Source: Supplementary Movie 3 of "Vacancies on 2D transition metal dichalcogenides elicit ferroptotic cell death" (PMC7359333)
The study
The authors expose cultured human cells, mainly BEAS-2B (bronchial epithelial) and THP-1 (macrophage-like), to thin sheets of materials such as WS2 and MoS2, and ask whether and how the cells are harmed.

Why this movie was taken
Time-lapse microscopy was used to compare cell shape changes under nanosheets with those under reference drugs. From the order in the text, this movie should be the doxorubicin treatment, used as the reference inducer of apoptosis; the file itself carries no treatment label. The cells are probably BEAS-2B, but this is not stated for the movie. It is a single greyscale transmitted-light view with a black border and no fluorescent marker. An orange arrow is overlaid; its meaning is not given. Dose (2 µg/mL in a related viability test), frame interval, total duration and scale are not stated for the movie.

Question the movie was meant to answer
How do the shape, contacts and integrity of the cells change over time under this treatment?

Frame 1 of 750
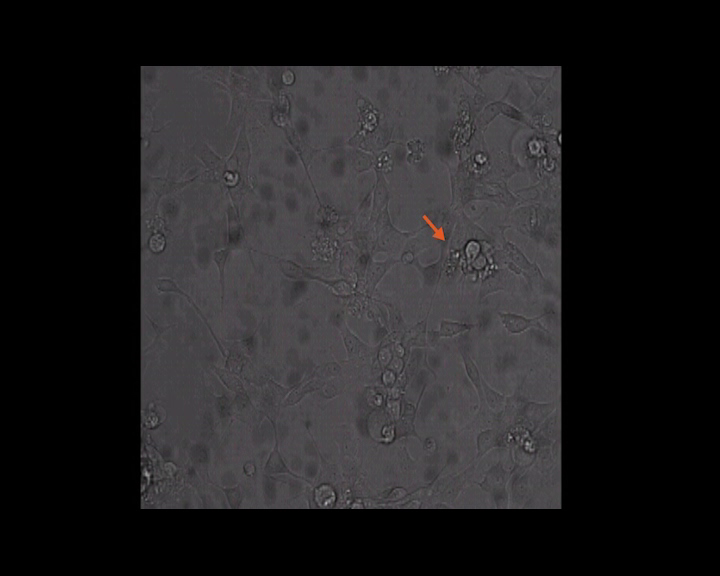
These are adherent cultured cells, probably bronchial epithelial BEAS-2B, which normally spread flat, anchored by integrin adhesions and held in shape by actin and microtubules, and touch their neighbours to build a sheet. The movie asks how that architecture fails, presumably under doxorubicin. In other work this drug poisons topoisomerase II and breaks DNA, and the damage can activate caspases through mitochondria. Caspases then cut cytoskeletal and adhesion proteins and switch on ROCK1, whose actomyosin contraction makes the cell contract forcefully and bleb (PMC8087448).

The culture is already stressed at this first frame, so this is probably not an untreated starting point. Many cells are still attached, including very thin, broad ones near the arrow and spindle-shaped ones trailing long, narrow processes, but they form a loose network with wide bare gaps. Among them, other cells have rounded up or broken into clusters of refractile granules, consistent with apoptotic bodies. The blurred dark spots lie across cells and bare gaps alike and are probably out-of-focus specks, so they should not be counted as detached cells. Beside the arrow, smooth rounded swellings sit amid refractile granules. They could be large blebs of a dying cell or remains lying on its flat neighbour. Without a caspase or membrane-permeability marker, shape alone cannot settle the mode of death.

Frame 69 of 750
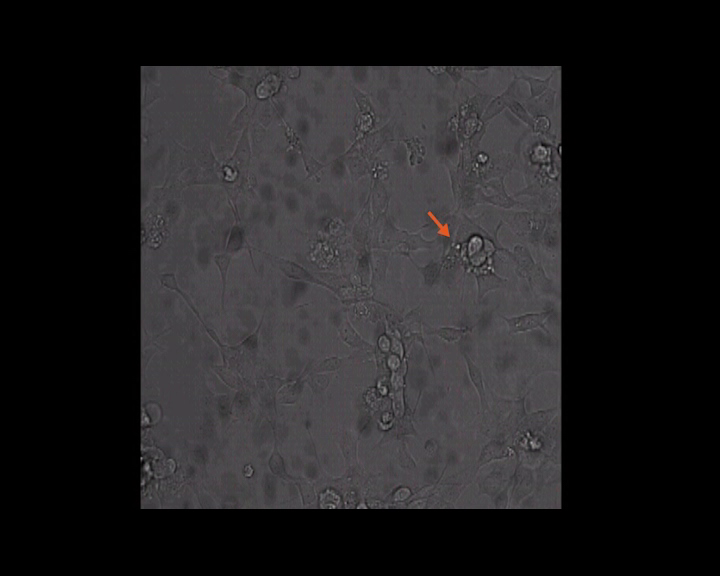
Cells are dying one at a time rather than together, as expected if each crosses its own caspase threshold after shared damage. Near the upper edge, a spindle cell with a long process, stretched below a compact rounded body, stays spread for most of the interval. Late on it lets go and breaks into a string of refractile granules within a couple of frames, losing its long process at the same moment. Caspase-cleaved ROCK1 drives such forceful contraction and blebbing in other cells (PMC8087448) and probably does so here. The rounded body above it then becomes more refractile and is drawn toward the upper edge. It was already compact and vesicular at the start, so this is probably release from its tether rather than a new rounding. Spread and spindle cells elsewhere, including one with a very long process, remain attached.

Cells already dying are changing form. Early in the interval the thin-walled balloon beside the central column of rounded cells collapses and granular material lies there instead, while a smooth sphere at the left margin gives way more gradually to a granular cluster. Rupture or detachment of swollen blebs could explain both. Ballooning and rupture also occur in secondary necrosis, when apoptotic remains are not engulfed, so they do not rule out apoptosis. Beside the arrow, the swellings shift and press closer together but persist, making a brief blebbing phase less likely there.

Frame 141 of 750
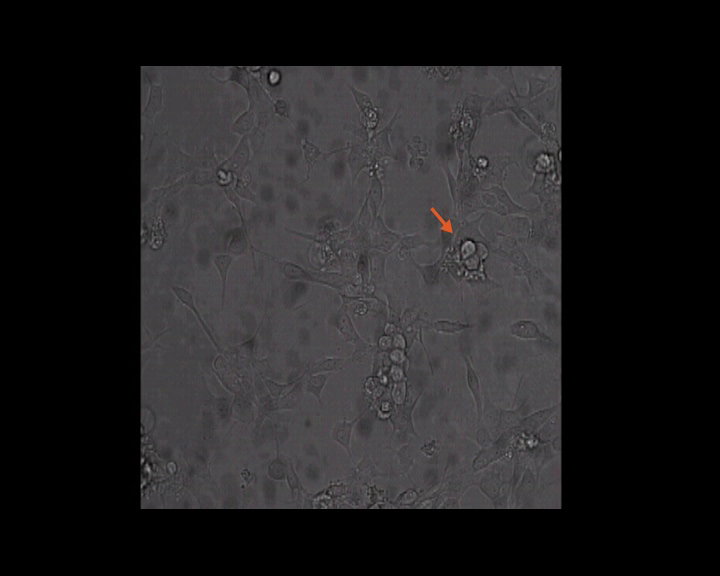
Individual cells continue to die, and some now break up without first spreading or retracting visibly, because they had already rounded. In the lower left, a small round, already detached-looking cell crumbles into a granular cluster about midway through the interval, and another below the central column does the same late on. This is the order expected when caspases release adhesions and then dismantle the cortex. At the upper edge, the freed rounded body becomes two-lobed, while a separate round cell beside it shrinks and turns very refractile. That fits condensation of a dying cell, but mitotic rounding cannot be excluded. Below them, the granules of the fragmented spindle cell draw together along a taut strand into one compact clump.

Dark fragments between the arrow and the upper centre turn into paler, rounder vesicles. Apoptotic bodies probably take up water as their membranes fail (secondary necrosis), although a focus shift could contribute. In the central column, smooth spheres become more numerous and tightly packed. The lobes beside the arrow rearrange but do not rupture, while neighbouring flat cells still move their edges, so these cells retain working adhesion and actin.

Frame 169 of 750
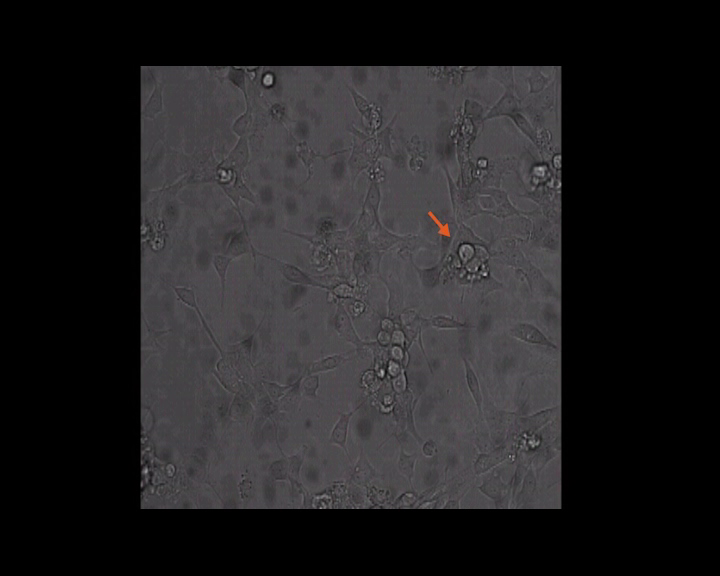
Death and active cell behaviour continue side by side, so the damage has still not disabled the whole culture. Just above the central column, a cell at the end of a spindle-shaped neighbour pulls together late in the interval into a refractile, lobed body, probably as actomyosin contracts and its adhesions let go. Meanwhile, the oval cell near the right edge stretches into a spindle with a tapered process. That takes working actin, microtubules and adhesion turnover, so this cell has not entered the execution phase.

At the arrow, the large smooth swellings survive again, but the fine granules around them give way to fewer, rounder vesicles, consistent with fragments swelling or fusing. A thin flat cell's edge becomes distinct beside them, supporting the idea that at least part of this material lies on or against a living neighbour. The compact sphere at the upper edge neither divides nor respreads, which mildly favours a condensed corpse over mitosis, though the unknown frame interval limits this test.

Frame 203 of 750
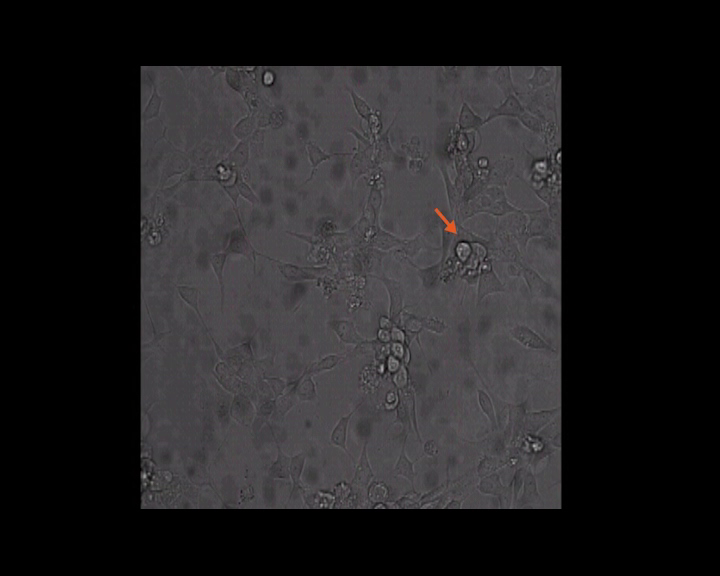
Dying cells are moving from contraction to disassembly, and one more cell appears to enter execution. The lobed body above the central column, which drew together in the last interval, crumbles into loose granular clusters by about midway. That supports reading its contraction as a death step, with fragmentation probably driven by ROCK1-powered blebbing and caspase cleavage of the cytoskeleton. Around the same time, the spindle cell just right of the column pulls in its tapered end and becomes short and granular-edged, probably as its adhesions fail and its cortex blebs.

Other cells still shape themselves: near the upper centre, a narrow cell broadens into a triangle, and another triangular cell becomes distinct beside the upper-right debris. A pale, thin-walled bulge forms against that debris, perhaps a swollen bleb, though a flat cell's edge could look similar. At the arrow, the main swelling survives and looks more textured inside, so its membrane has not visibly ruptured.

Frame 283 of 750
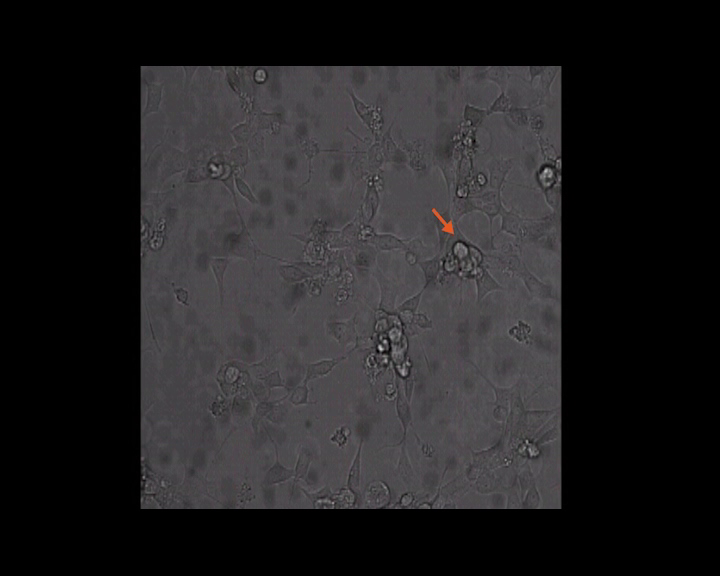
Several cells that were still shaping themselves now enter execution, and execution is quick once it starts. A cell in the lower left crumbles first, around midway; soon afterwards a triangular cell below the central column narrows and breaks into granules, and directly after it the spindle cell near the right edge, spread until then, becomes an isolated granular cluster within a few frames. At the far left, the cell with the very long process first pulls that process in and only later ends as a small cluster. This long delay and rapid collapse fits switch-like caspase activation. Normal spreading therefore says little about how close a cell is to death.

The upper-centre triangular cell shrinks late to a granular remnant with thin processes still attached, so its body probably contracted faster than all its anchors let go. In the lower left, a rounded body becomes a smooth, refractile sphere enclosed by the crescent of a flat cell. This could be a corpse taken up by its neighbour or a sphere merely lying under or over it; this view cannot tell. In the central column, the spheres press into a compact mass with less distinct boundaries.

At the arrow, the main swelling still has not ruptured. Around it, surviving flat cells show smooth, concave edges bordering bare gaps, probably held under tension between their remaining adhesions.

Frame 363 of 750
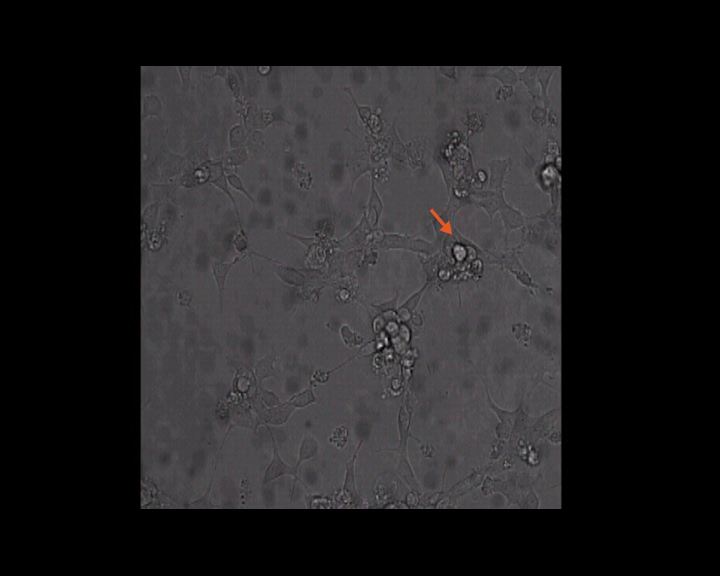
Execution keeps claiming cells one at a time. At the upper right, the triangular cell and the spindle cell extending from it collapse together early into a dark, lobed strand, which soon separates into two granular clusters. Left of the central column, a spindle cell shrinks to a granular bead on thin processes, and a flat cell beside it crumbles shortly after, again suggesting that anchors outlast the body. The thin-armed remnant at the upper centre finally loses its processes and ends as a granular cluster.

A neighbour of the arrowed cluster shows how active a cell can still be among the dying. This flat cell stretches into a long process pointing away from the cluster, so its actin and adhesions still work. Late in the interval its surface turns rough and granular along its length, but it neither shortens nor rounds up. Cortical blebbing would look like this, though without retraction the roughness alone does not show that the cell is dying.

The main arrowed swelling becomes smaller, more refractile and coarsely textured without obvious rupture; condensation or vacuolation could explain this. Its companion also shrinks. Distinct spheres reappear in the central column, so its earlier compaction was not lasting fusion. One surviving cell broadens into a band toward the arrowed cluster.

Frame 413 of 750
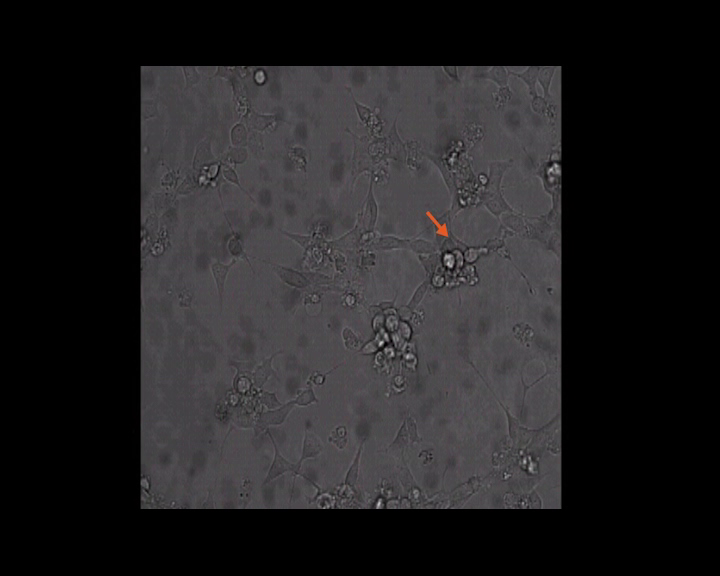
The flat cell beside the arrowed cluster now goes through execution in full view. It first loses its rough surface and becomes a smooth spindle, so its cortex was still working. It then collapses within a few frames, just past midway, into a small dense granular body drawn toward the cluster, while a long, thin process stays pinned at its far tip. Actomyosin contraction probably overpowered most adhesions, leaving that distal anchor.

Soon afterwards, a smooth sphere appears where the collapsed cell meets the cluster and persists to the end. It is probably a large bleb inflated by cortical pressure or water entry through a failing membrane. This makes it more plausible that the older arrowed swellings arose from dying cells in the same way, though the main one remains refractile and unruptured.

Elsewhere, a smooth oval cell beside the column bursts into granules late and abruptly. Below the column, a spindle cell and a granular cell pressed against it take a different course. They shorten and look rough at first, but by the end lie side by side as flat, triangular cells with clear outlines. Rough texture is therefore reversible in some cells, and only lasting contraction and fragmentation mark death here. Other flat cells remain spread, so death is still asynchronous.

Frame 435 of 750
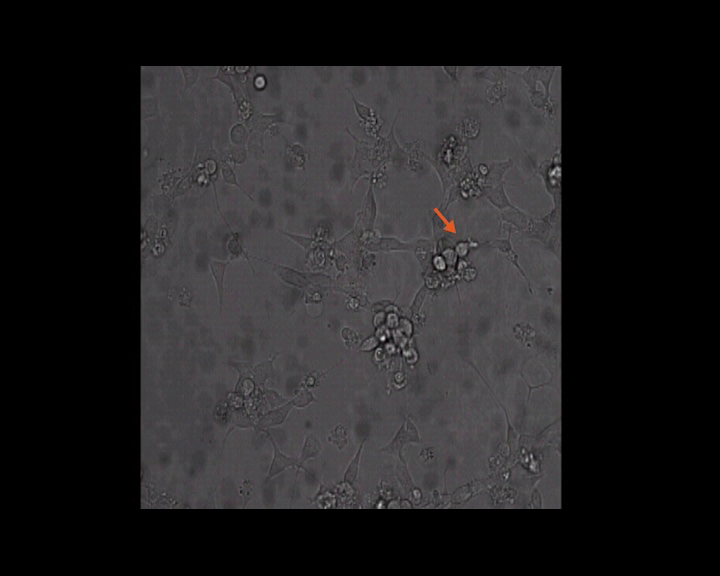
The arrowed cluster loses its mechanical link to the collapsed neighbour while keeping its hold on the cell above. Its main swelling moves quickly away from the collapsed cell in the first third of the interval, then slows, as expected when tension across a contact or adhesion is released. By about midway, the thin flat cell that curved from the cell above to the cluster's far side no longer shows its smooth arc. It draws back into a darker fold over the swellings, probably recoiling under actomyosin tension; whether caspases had weakened its adhesions cannot be seen. A thin edge still runs from the upper cell's tapered end to the other flank of the cluster, so this side stays joined.

The main swelling, its companion and the newer sphere spread apart but stay smooth and unruptured, so the sphere is not a briefly cycling bleb. The collapsed cell's long process remains pinned at its far tip, showing how durable some anchors are. The central column changes little, and several spread cells still hold their shape.

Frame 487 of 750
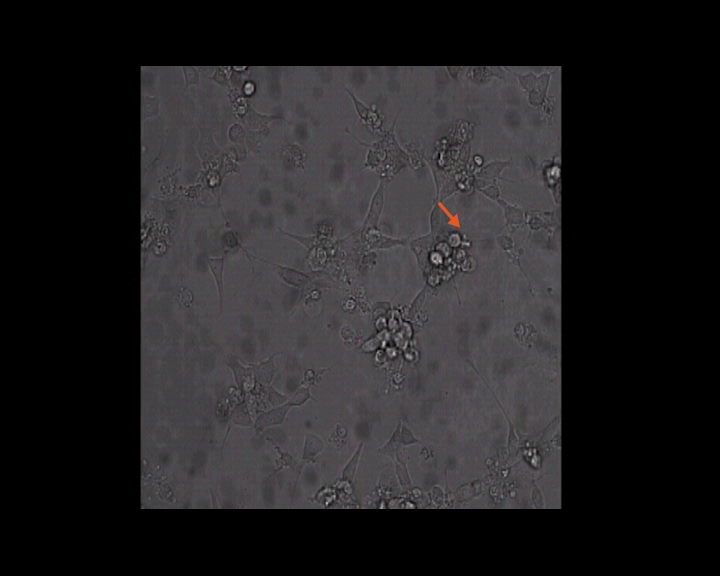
Execution continues cell by cell, while a surviving cell strengthens its contact beside the arrowed cluster. The star-shaped flat cell at the lower left contracts abruptly within the first few frames into a rough, dark body. It then stays stretched along its beaded arms and only slowly shrinks into granules. A spread cell near the right edge becomes granular soon after it, and late in the interval a smooth spindle cell at the upper left breaks into granules. All fit a sudden, probably caspase-driven collapse after a long spread phase, but the star-shaped cell shows that arms can hold a contracted body for a while.

Next to the arrow, the flat cell above the cluster gradually broadens downward along the thin edge that already joined them. By the end it carries an oval, probably nucleus-containing body and meets the band-like cell at the cluster's side along a smooth, curved edge. This needs working actin and adhesion turnover, so these cells still maintain their network around the corpses.

The arrowed swellings become rounder and more ring-like inside, perhaps through water uptake or vacuole formation, but none visibly ruptures. The collapsed neighbour's thin process stays pinned. At the upper left, a smooth swelling also gives way to granular remains.

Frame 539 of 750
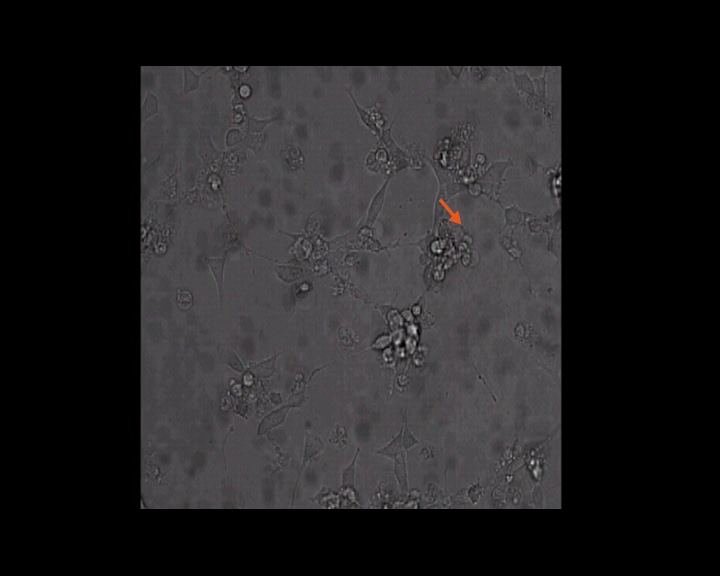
The arrowed cluster begins to lose integrity, one swelling at a time. The main swelling's companion dims and breaks up first; shortly afterwards, around midway, the smooth sphere nearest the arrow tip, which came from the collapsed neighbour, loses its refractile contrast in one step. It leaves a pale outline that later crumples. Its membrane has probably become permeable, letting dense contents escape as in secondary necrosis, although a shift out of focus beneath debris could look similar. The very refractile main swelling beside it survives. In the same step, dark granular material gathers where the flat cell from above meets the cluster, but that cell keeps a taut, smooth edge reaching the cluster's upper side.

Contacts fail around it too. The flat cell bridging toward the cluster from its left collapses early, leaving a thread that becomes beaded, probably as its cytoskeleton breaks down. A short fibre anchoring the cluster's lower side disappears around midway, when the cluster changes. By contrast, the collapsed neighbour's longer process grows faint but still reaches its far tip. At the lower left, flat cells contract into dark bodies and the enclosed sphere becomes smooth and refractile again late among thin spread arms, while an adjacent spindle cell remains attached: death is still asynchronous.

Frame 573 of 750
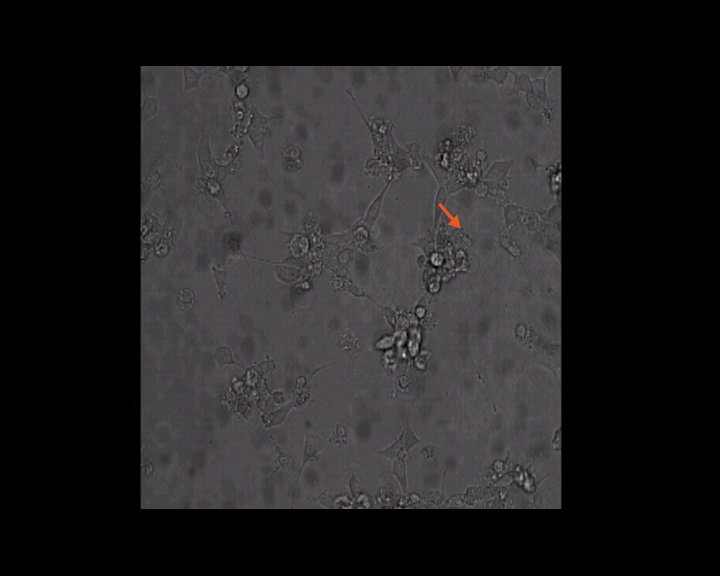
The dying cluster at the arrow loses a side anchor and keeps swelling. The beaded thread to its left holds at first, then disappears in one step by about midway, just as the cluster shifts toward the central column. The weakened thread probably snapped and released tension. Afterwards, pale, thin-walled balloons become clearer at the cluster's edges, one replacing a denser bleb near the arrow tip. This fits water entry and loss of contents through failing membranes, supporting secondary necrosis, while the most refractile swelling remains intact and becomes more spherical. The narrow cell from above stays smooth-edged and still reaches the cluster's upper side.

Elsewhere, the triangular cell at the left keeps its shape until the last step, then abruptly shrinks to a narrow granular remnant, another sudden execution. One small sphere atop the central column gives way to granular material late, probably by rupture. At the lower left, the spindle cell becomes irregular and lobed early, and a flat cell beside it turns granular in the last step.

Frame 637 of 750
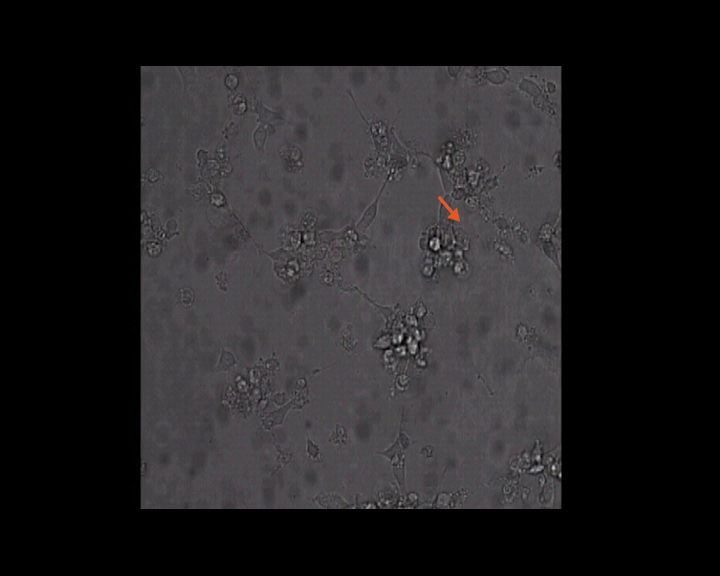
The arrowed cluster breaks free from the central column and is drawn away as a unit. Small spheres keep the two groups nearly touching for most of the interval. Late on they part, and the cluster, which had already begun to move, climbs steadily toward the narrow cell above, whose visible span shortens. The column itself does not move back. The cell's remaining actomyosin tension probably pulled the corpse mass off weak contacts, although passive recoil could do the same. The loose, ruptured-looking material near the arrow tip is drawn in, leaving a compact cluster, while the most refractile swelling is still intact. Early in the interval, the collapsed neighbour's long-pinned process finally snaps, and a short stub remains on the body, as expected of a fibre still under tension.

Execution continues elsewhere. The triangular cell beside the upper-right debris stays spread at first, then collapses around midway into a dark, branched remnant. A pale sphere below it grows clearer and coarsely granular inside by the end, fitting swelling before rupture. At the upper left, a flat elongated cell becomes a granular cluster late, and near the bottom one of a pair of triangular cells narrows and darkens by about midway. The spindle cell between the upper and left groups remains smooth and attached, so death is still asynchronous.

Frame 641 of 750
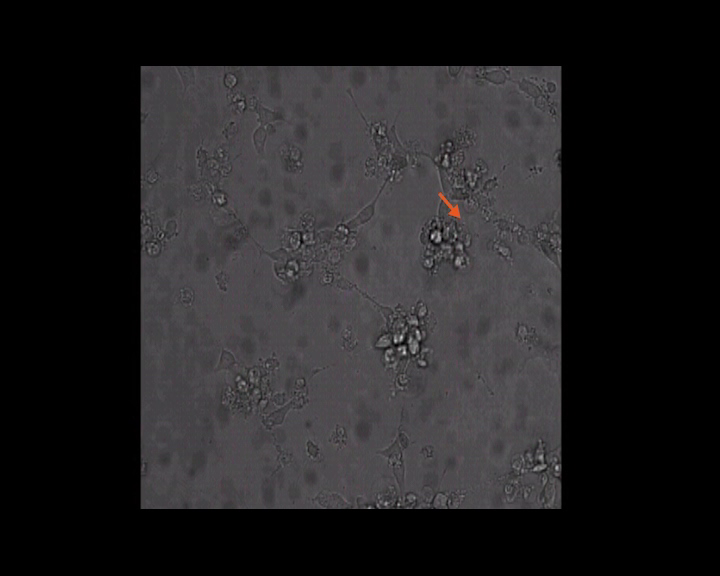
The freed corpse cluster keeps drawing toward the narrow cell above it, so the recoil is a continuing pull and not just a single snap. Over these few frames the cluster rises in small steps while its swellings largely keep their arrangement, the cell's visible span to it shortens further, and the gap to the central column widens slightly. The cell still has a smooth outline, which makes residual actomyosin tension more likely than a passive drift, although slow elastic relaxation could look the same. The most refractile swelling is still intact, and its neighbours only rearrange slightly.

A similar small displacement happens at the lower end of the spindle cell between the upper and left groups. The refractile sphere there moves toward the left group and the cell body follows without rounding or roughening. The cell is probably still attached and under tension, with dead material moving against it. No new cell clearly enters execution, as expected over such a short interval when deaths are asynchronous.

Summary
These adherent cells, probably BEAS-2B, stay spread through integrin adhesions and actomyosin tension. If the drug is doxorubicin, DNA damage would activate caspases that dismantle both; neither drug nor caspase is visible here. At frame 1 the culture is already stressed, with a loose network of flat and spindle cells among refractile clusters. Cells then die one by one. Many stay spread or keep remodelling for long periods, then contract and turn granular within a few frames: a spindle cell at the upper edge (frames 53 to 57), the one near the right edge (261 to 267), the arrowed cluster's neighbour (393 to 399), the triangular cell beside the upper-right debris (about 599 to 603). Beside the arrow, the main swelling stays refractile from frame 1 to 641, while its companion breaks up and a newer sphere abruptly pales around frames 501 to 513, probably by membrane failure. Retracting cells draw corpses into compact clusters, and the arrowed cluster parts from the central column at about frame 630. By frame 641 few spread cells remain, joined by thin, taut strands between clusters.

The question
The movie answers this partly. Shape change is clear: spread cells retract, sometimes round up, and break into granular clusters (frames 169, 203, 283, 413). Rough texture alone is not death, because some rough cells smooth or flatten again by frame 413. Contacts are remodelled and then fail: beside the arrow one edge is lost by frame 435, the upper cell strengthens its remaining contact by 487, a side thread is lost by 557, and the cluster leaves the column at about 630. Integrity is less certain. Fragmentation looks apoptotic, while late ballooning and probable membrane failure (frames 513, 539, 573) suggest secondary necrosis, which follows when apoptotic remains are not cleared (PMC5216131), but no marker reports caspases or membrane permeability. The treatment is unlabelled, no untreated control is identified, and the culture starts damaged, so the movie cannot establish cause, onset or rate. Images end at frame 641; the remaining frames of the file are blank.

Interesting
1. Cells look healthy until shortly before collapse; the arrowed neighbour even regains a smooth spindle shape first. This could reflect a switch-like caspase threshold with different delays per cell. The timing pattern is fairly certain, the mechanism is not. A live caspase-3 reporter, with and without a caspase inhibitor, would test it.

2. Some distal anchors far outlast the cell body: one process stays pinned from about frame 397 until it snaps at about frame 580, leaving a short stub. Adhesions there may be cleaved late, or the thread may be a passive retraction fibre. I am confident of the persistence. Labelled paxillin and actin would distinguish these.

3. Corpses appear to be pulled together by surviving cells: the arrowed cluster moves at a nearly steady rate toward the cell above it (frames 627 to 641). Steady motion favours an active pull over a decaying elastic recoil, but only moderately. Elsewhere a refractile sphere sits within the crescent of a flat cell (about frames 215 to 283), so some engulfment by neighbours is also possible. Laser-cutting the strand or inhibiting myosin would test the pull; a membrane label would show engulfment, and propidium iodide with annexin V whether the intact swellings are still sealed.

